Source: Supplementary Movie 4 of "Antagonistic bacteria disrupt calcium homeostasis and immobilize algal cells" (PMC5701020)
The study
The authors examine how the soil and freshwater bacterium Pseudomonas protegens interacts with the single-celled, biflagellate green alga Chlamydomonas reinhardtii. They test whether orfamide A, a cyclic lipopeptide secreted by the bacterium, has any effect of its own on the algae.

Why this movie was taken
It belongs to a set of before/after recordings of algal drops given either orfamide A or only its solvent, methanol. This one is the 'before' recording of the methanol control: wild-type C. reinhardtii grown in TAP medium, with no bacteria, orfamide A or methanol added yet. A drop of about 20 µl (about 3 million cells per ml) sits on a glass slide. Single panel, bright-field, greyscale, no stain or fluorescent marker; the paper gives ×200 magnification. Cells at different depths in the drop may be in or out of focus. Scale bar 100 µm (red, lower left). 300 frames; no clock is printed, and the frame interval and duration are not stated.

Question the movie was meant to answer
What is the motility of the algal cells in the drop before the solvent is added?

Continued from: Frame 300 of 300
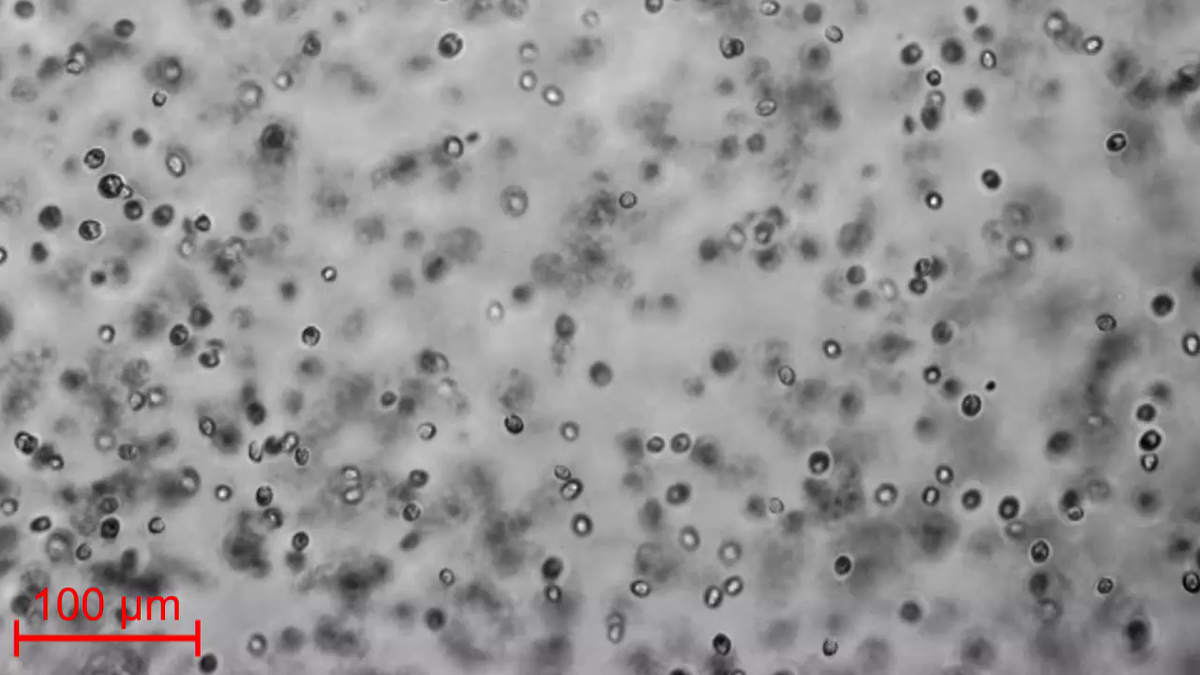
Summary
Each alga is a single cell that, from other work, rows with two anterior flagella bent by ATP-powered dynein. Flagella are not resolved here, so their beating is inferred from movement. From frame 1 to 300, in-focus cells kept intact, oval outlines and most swam along their own paths in all directions. Followed swimmers advanced about 16 µm per frame step relative to the water, and this pace stayed between about 15 and 17 µm through every long stretch of the recording. Small particles revealed a slow drift, leftward throughout at about 4–7 µm per step on average, with a downward part that faded and became slightly upward near the end. A minority of whole, intact algae moved only with this drift, some for 30 to 60 steps. Cells also entered and left focus, consistent with swimming through the drop's depth. Clusters broke up within a few frames. I saw no mass stopping, settling, attachment or lysis by frame 300. Times are in frames only, because the interval is unknown, and every third step is only about half as long as the others.

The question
Before the solvent is added, most of the algae swim actively, in many directions, from the first frame to the last. The best evidence is that cells move two to four times faster than nearby tracers and away from each other, as in frames 35–38, 80–87 and 283–284, at a steady pace to the end. No cells held their place more often than chance; in the paper's orfamide A recording of this species, more than half do over six steps. Among objects that could be matched across a short step, roughly one in eight moved with the drift. This includes some debris, and about half the in-focus objects could not be matched, so it is only a rough guide to the non-motile fraction. Without a frame interval I cannot give speeds; if these cells swim at the 100–200 µm/s known from other work (PMC3973360), a full frame step lasts roughly 0.1–0.2 s, which is a guess. The effects of methanol and orfamide A are not tested within this recording.

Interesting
First, the non-swimming algae look intact and appear throughout, for example one oval cell that only drifts from about frame 169 to 233. They could lack flagella, be near division, when flagella are resorbed, or have been damaged in handling. A large round alga about 15 µm across, swimming at about half pace in frames 84–87, may be an intermediate case. I am fairly confident that non-swimmers exist, but not of the cause; high-speed imaging of flagella with a DNA stain would test this.

Second, a two-lobed object moved slowly against the drift from frame 232 to about 260, turning without coming apart. It may be unseparated daughters with poorly coordinated flagella. I am moderately confident it was a joined pair, but not that the two were sisters. Following synchronised cultures, or adding the hatching enzyme that digests the mother wall, would test this. The pair near the top in frames 6–9 was probably two swimmers crossing.

Third, headings were mildly uneven: about 58% of swimming steps pointed toward the top of the field, in every part of the recording, while in-focus cells were more numerous at the left and in the lower part. Light, flow, convection or a tilted focal plane could cause this. Confidence in any directed response is low; rotating the slide, changing the light direction and comparing phototaxis mutants would separate these causes.

